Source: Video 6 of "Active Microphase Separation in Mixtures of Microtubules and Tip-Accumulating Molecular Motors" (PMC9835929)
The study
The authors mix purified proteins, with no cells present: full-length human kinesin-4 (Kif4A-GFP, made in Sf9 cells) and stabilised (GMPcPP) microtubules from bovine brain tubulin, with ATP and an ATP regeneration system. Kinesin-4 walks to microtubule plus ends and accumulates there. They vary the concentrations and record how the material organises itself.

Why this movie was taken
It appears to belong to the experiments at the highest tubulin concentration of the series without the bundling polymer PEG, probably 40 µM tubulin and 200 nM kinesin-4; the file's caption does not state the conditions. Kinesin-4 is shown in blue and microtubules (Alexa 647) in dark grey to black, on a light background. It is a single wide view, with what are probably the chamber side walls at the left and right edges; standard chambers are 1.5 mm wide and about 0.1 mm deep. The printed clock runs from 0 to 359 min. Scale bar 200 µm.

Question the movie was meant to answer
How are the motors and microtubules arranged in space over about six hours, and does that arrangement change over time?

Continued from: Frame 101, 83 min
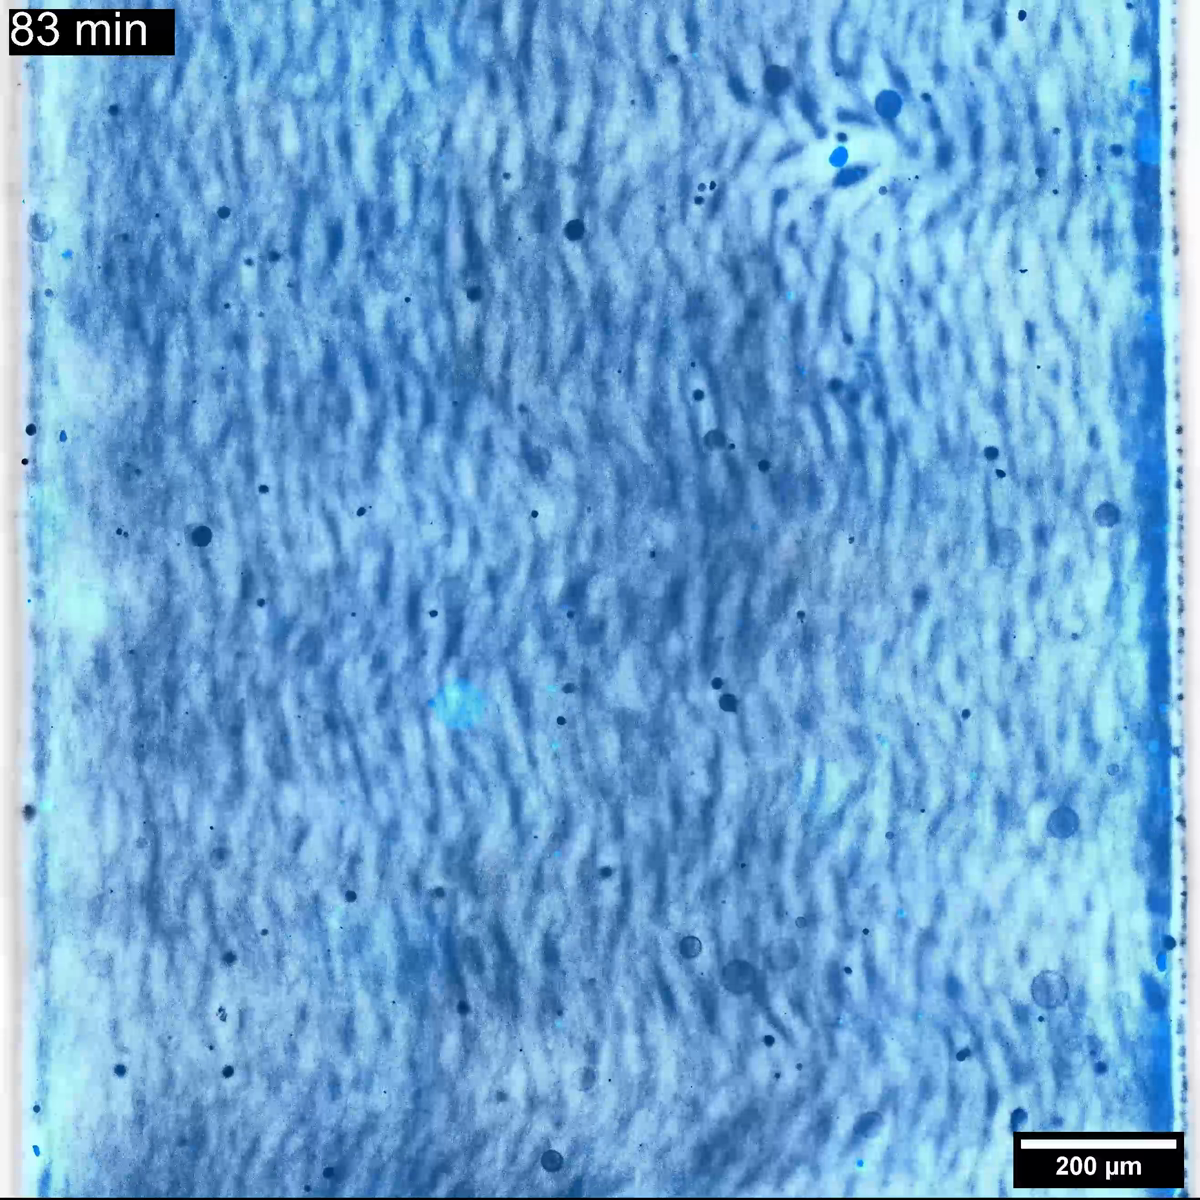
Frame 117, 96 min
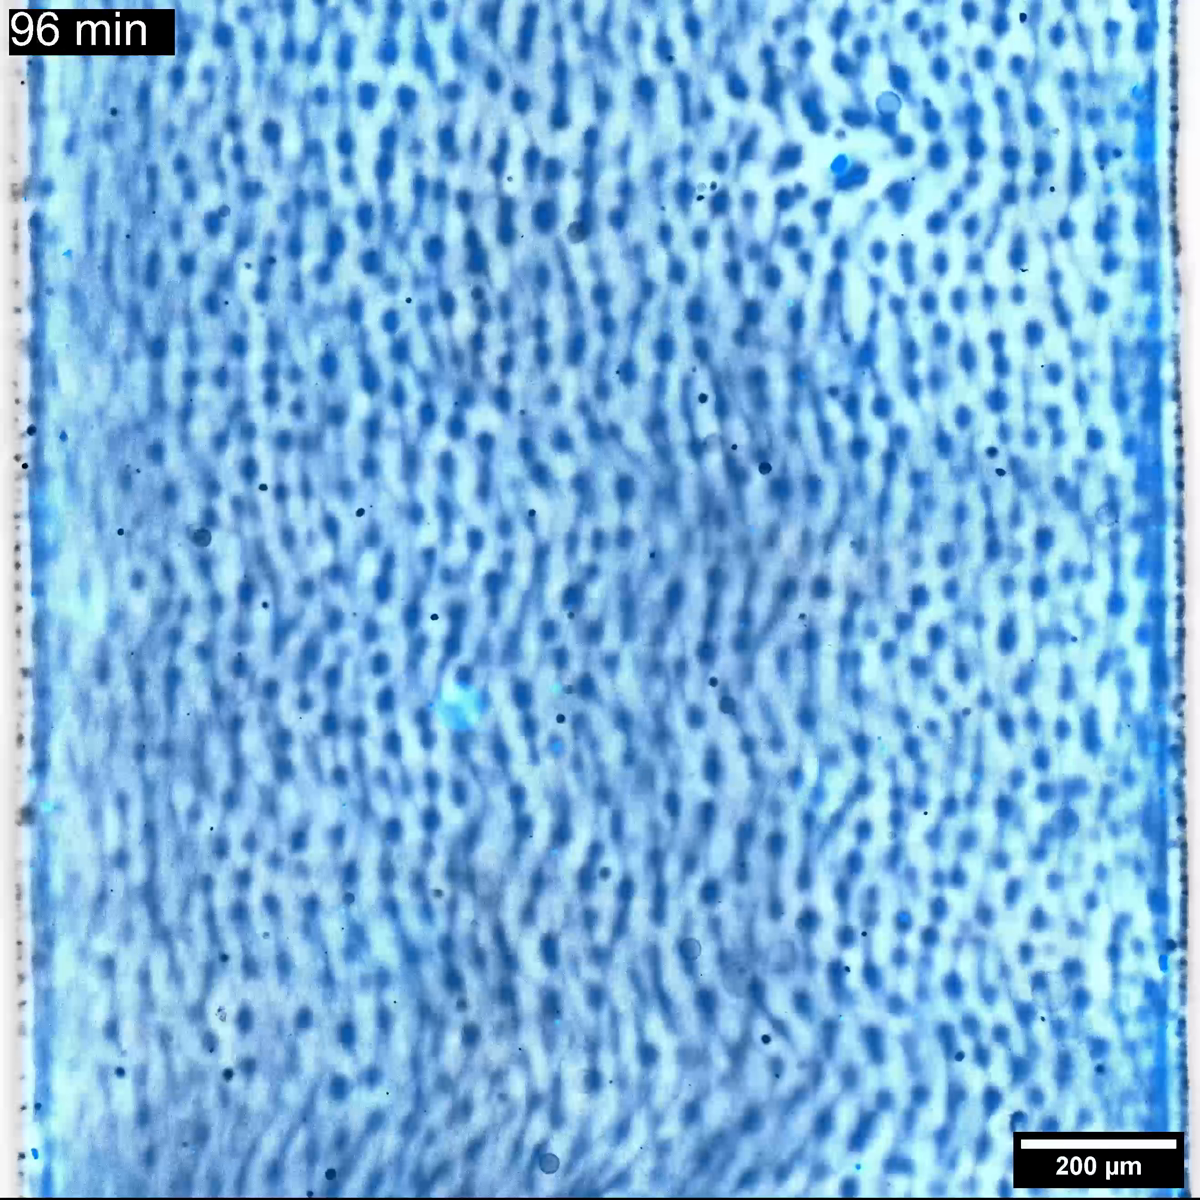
The crowded network now breaks into many small contractile units. Little changes until about 87 min, then from 90 to 94 min the streaks knot and pinch into compact clumps, about 25 µm wide, often longer along the channel, and roughly 40-60 µm apart, with paler material between them. Motors and microtubules gather together in each clump. Kinesin-4 is probably drawing plus ends together into aster-like cores, each depleting filaments around it, which would limit its size. Radiating microtubules are not resolved, and some clumps could be columns seen end-on.

Many clumps lie in rows along former streaks while embedded bodies barely move, so collapse is local. Breakup runs ahead on the right and around the early defect, while streaks persist in the centre and at the left margin, so a small lead there may persist. The left edge now also has a motor-rich strip and a narrow gap at the wall, following the right edge. Streaks that have not yet pinched keep their alternating tilt, so local contraction is acting on a network that had already bent.

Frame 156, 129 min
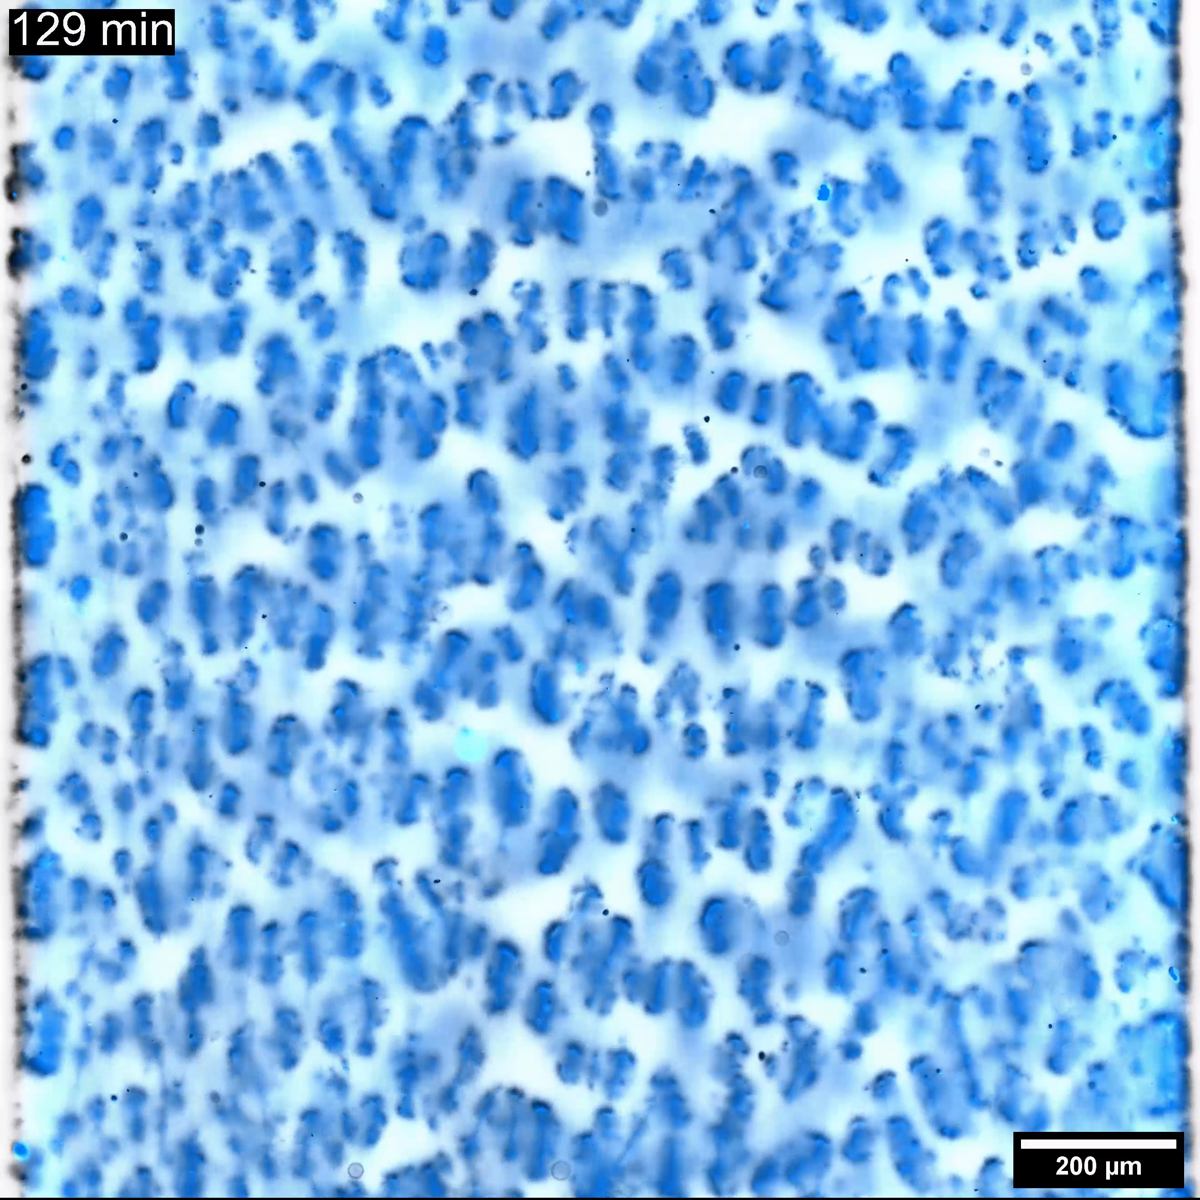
The contractile units now grow and join instead of settling into fixed asters. By about 107 min the lagging centre and left margin have broken into clumps too, so the lead on the right was temporary. Clumps then enlarge, mostly lengthening along the channel from about 45 to 65 µm while widening only to about 30 µm, and from about 113 min neighbours gather into lobed clusters and rows, many running across the channel. Protein-poor voids open between them, widening fastest after 118 min. My suggestion that local depletion would cap clump size therefore needs revising.

Kinesin-4 probably holds plus ends together in each clump while microtubules that still bridge clumps let motors pull them closer. In support, paler protein haze links clumps within a cluster, while embedded bodies shift unevenly, hardly at all in places on the left and tens of micrometres elsewhere. Motors and microtubules also begin to separate: where clumps face a void, microtubules concentrate in a thin outer rim and kinesin-4 lies about 10 µm deeper. This fits aster-like order, with plus ends held inside and filaments pointing outward, though polarity itself is not marked. The motor-rich wall strips also split into separate patches.

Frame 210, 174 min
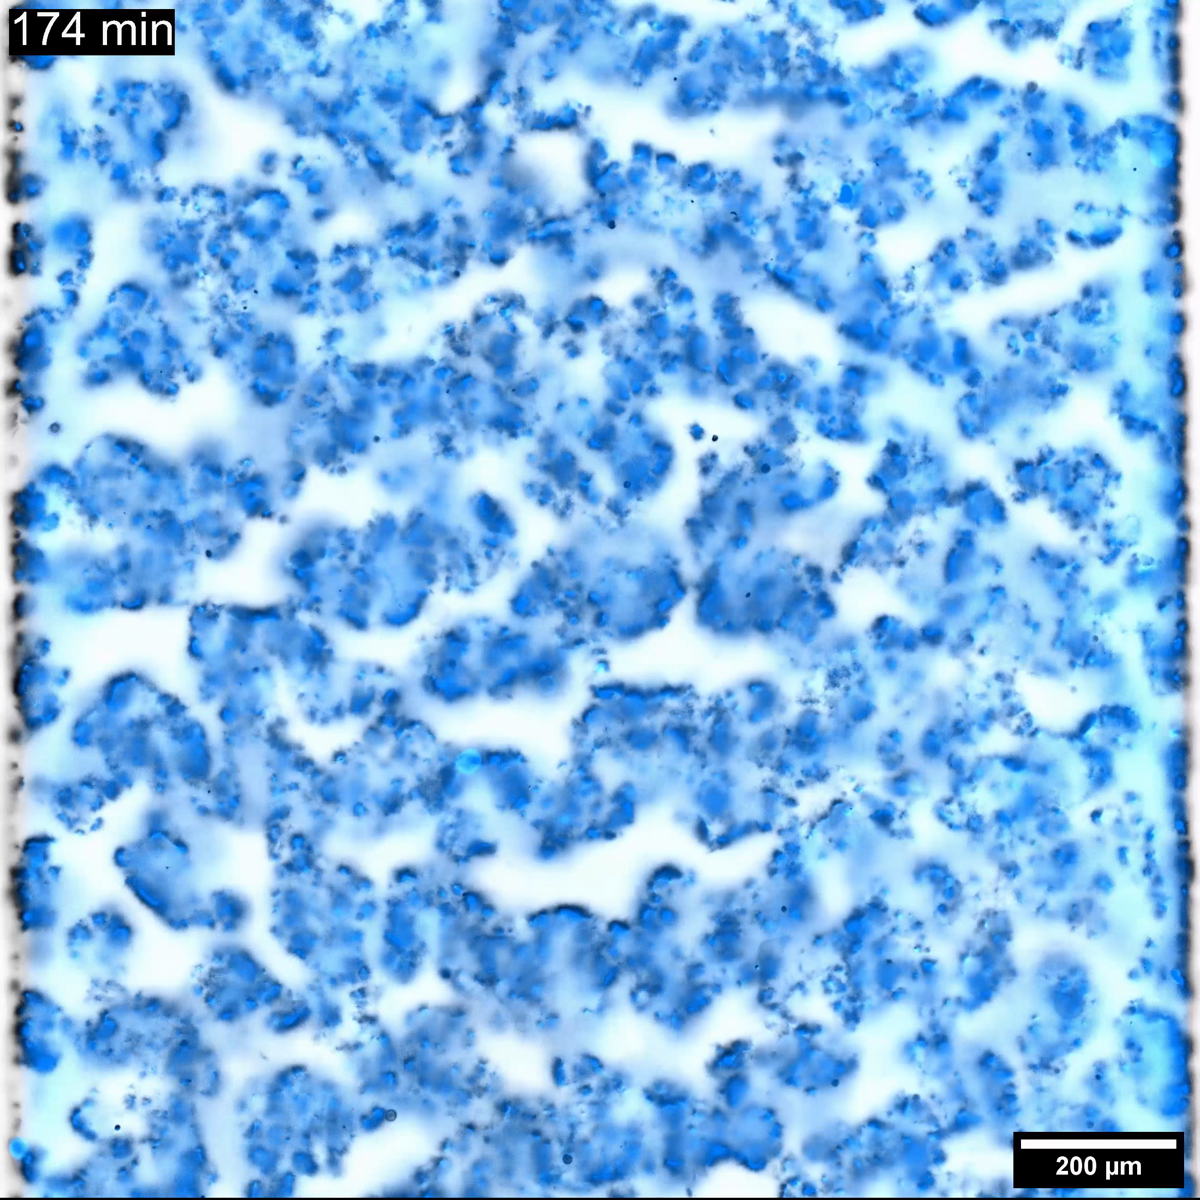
The motor-microtubule clusters go through two overlapping changes: they merge, then their surfaces break up. Until about 151 min, neighbouring clumps pull together into lobed clusters, mostly 100-200 µm across, many linked into ragged bands across the channel as the voids widen. After that, the larger voids change much more slowly, probably because material that could be drawn in is already committed to clusters, or because wall attachments and remaining bridges hold them apart.

The clusters keep a layered edge: a dense, curved microtubule rim faces the void, with kinesin-4 strongest about 10-15 µm deeper. That is the order expected if plus ends and motors line the inside and filaments point outward. Meanwhile the smooth clumps roughen into motor-rich, microtubule-poor granules and short curved fragments roughly 5-20 µm across, widespread by 174 min. In another movie of this study, taken under different conditions, a contracted bundle with motors inside and microtubules bristling outward wrinkled, and pockets folded in from its surface. Similar folding of a motor-lined layer probably roughens the clusters here, but motor aggregation could look similar and filament polarity is not marked. Cluster growth therefore was not leading to smooth, stable bodies.

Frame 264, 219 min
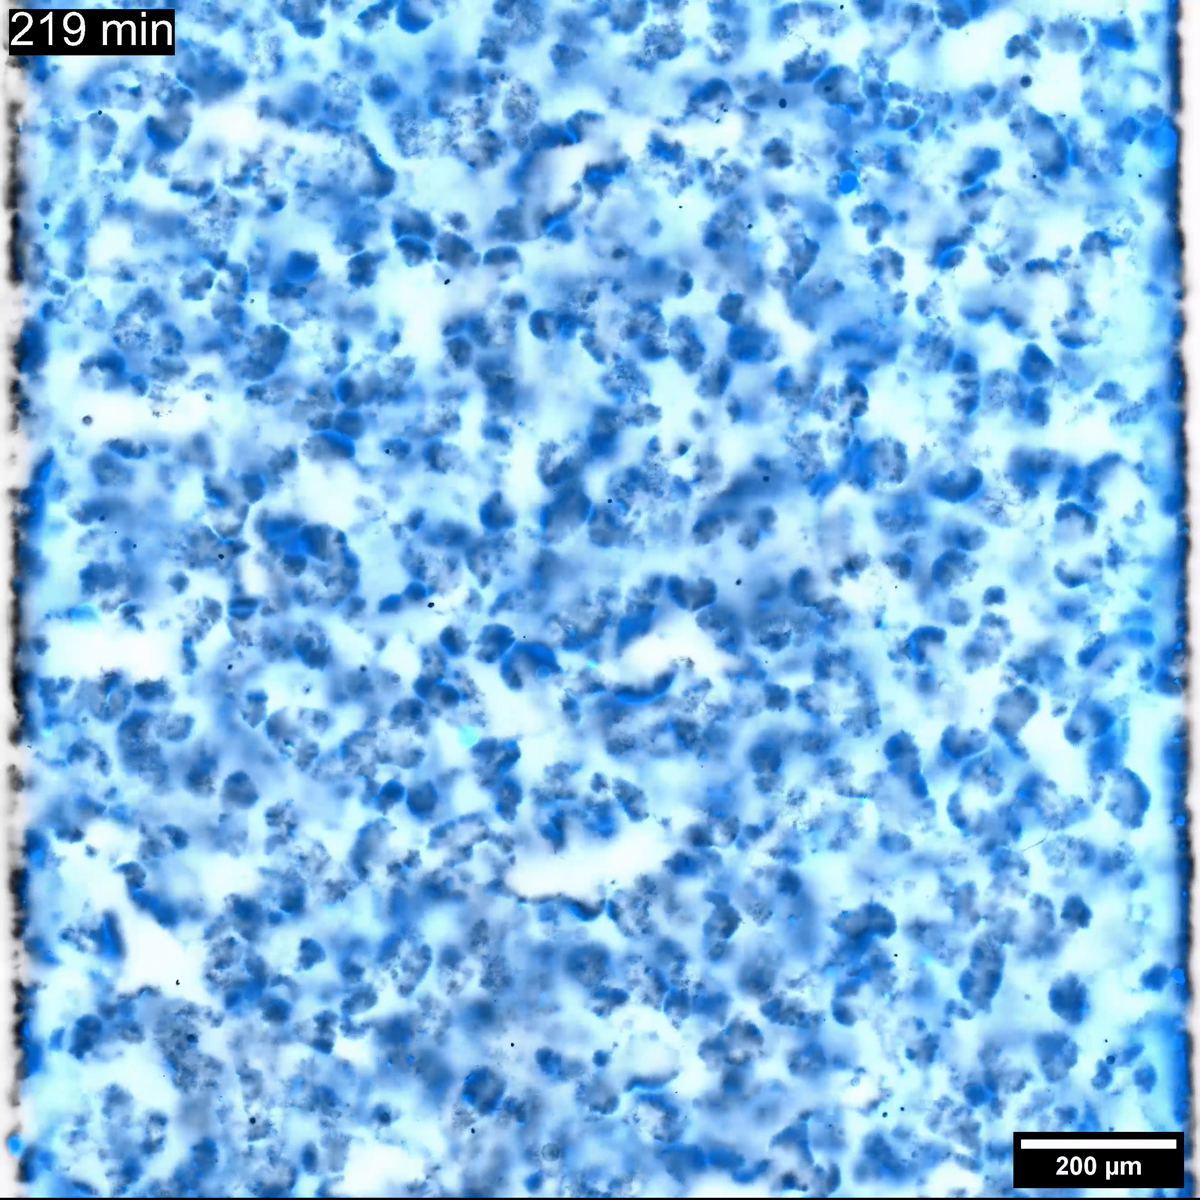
The large clusters now come apart, and their material spreads back through the chamber as many smaller clumps. From 174 to about 189 min, the clusters keep their outlines while granules multiply; they then lose those outlines. By 211-219 min, separate lobed clumps roughly 30-60 µm across are nearly everywhere. The void below mid-chamber shrinks from nearly 400 to about 200 µm long, and others fill or narrow, leaving a few remnants.

The layered order of the clusters is lost as they break: the microtubule rims facing voids fade except for a few curved remnants, and dense, speckled microtubule masses now form much of each new clump. Local contraction alone fits this poorly, because material is also moving outward into the voids. Motors may slide filaments apart, or the motor-lined layers inside clusters may fold and tear into pieces, with elastic relaxation after bridges fail contributing. Some clumps show a speckled, microtubule-rich face beside a smoother motor-rich cap, and thin curved lines border others, perhaps sheets seen edge-on. Filament polarity remains unresolved, but the roughening at 174 min was an early stage of this breakup.

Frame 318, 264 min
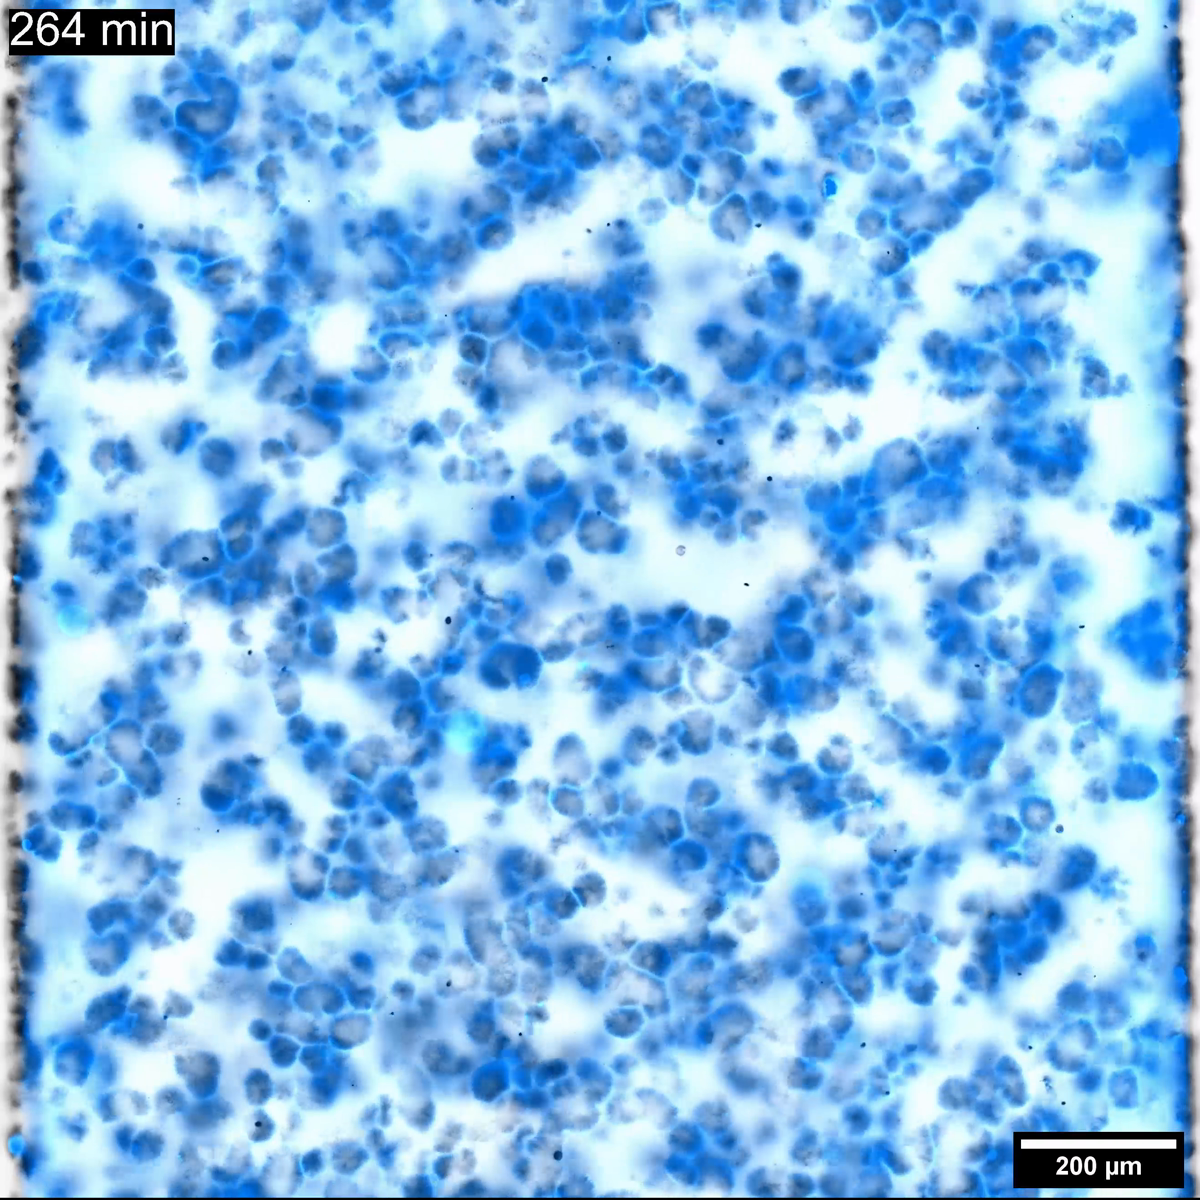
The motors and microtubules now reorganise into a foam-like material, with the order of the earlier clusters reversed. Granular, lobed clumps become rounder, mostly 30-60 µm across, and many acquire a motor-containing outline around a greyer, microtubule-rich interior; at 129-174 min the microtubules had formed the outer rim instead. From about 234-241 min, outlines of neighbouring clumps meet as shared, microtubule-poor walls and three-way junctions, and local patches keep much the same arrangement through 264 min. Kinesin-4 probably gathers plus ends into curved sheets, with filaments extending to either side. Another movie of this study labels a similar progression, from contraction through monolayers to bilayers, but polarity is unresolved here and some outlines may be overlapping clump edges.

Spreading fills most of the old void below mid-chamber by 234 min, but new protein-poor channels then open, especially in the upper and central regions, as compartments cluster into bands. Remaining bridges or shared walls probably pull them together. The cluster breakup was therefore a step toward connected compartments, not lasting dispersal. Meanwhile, the nearly continuous motor-rich strip at the right wall thins and separates, leaving compact bright masses.

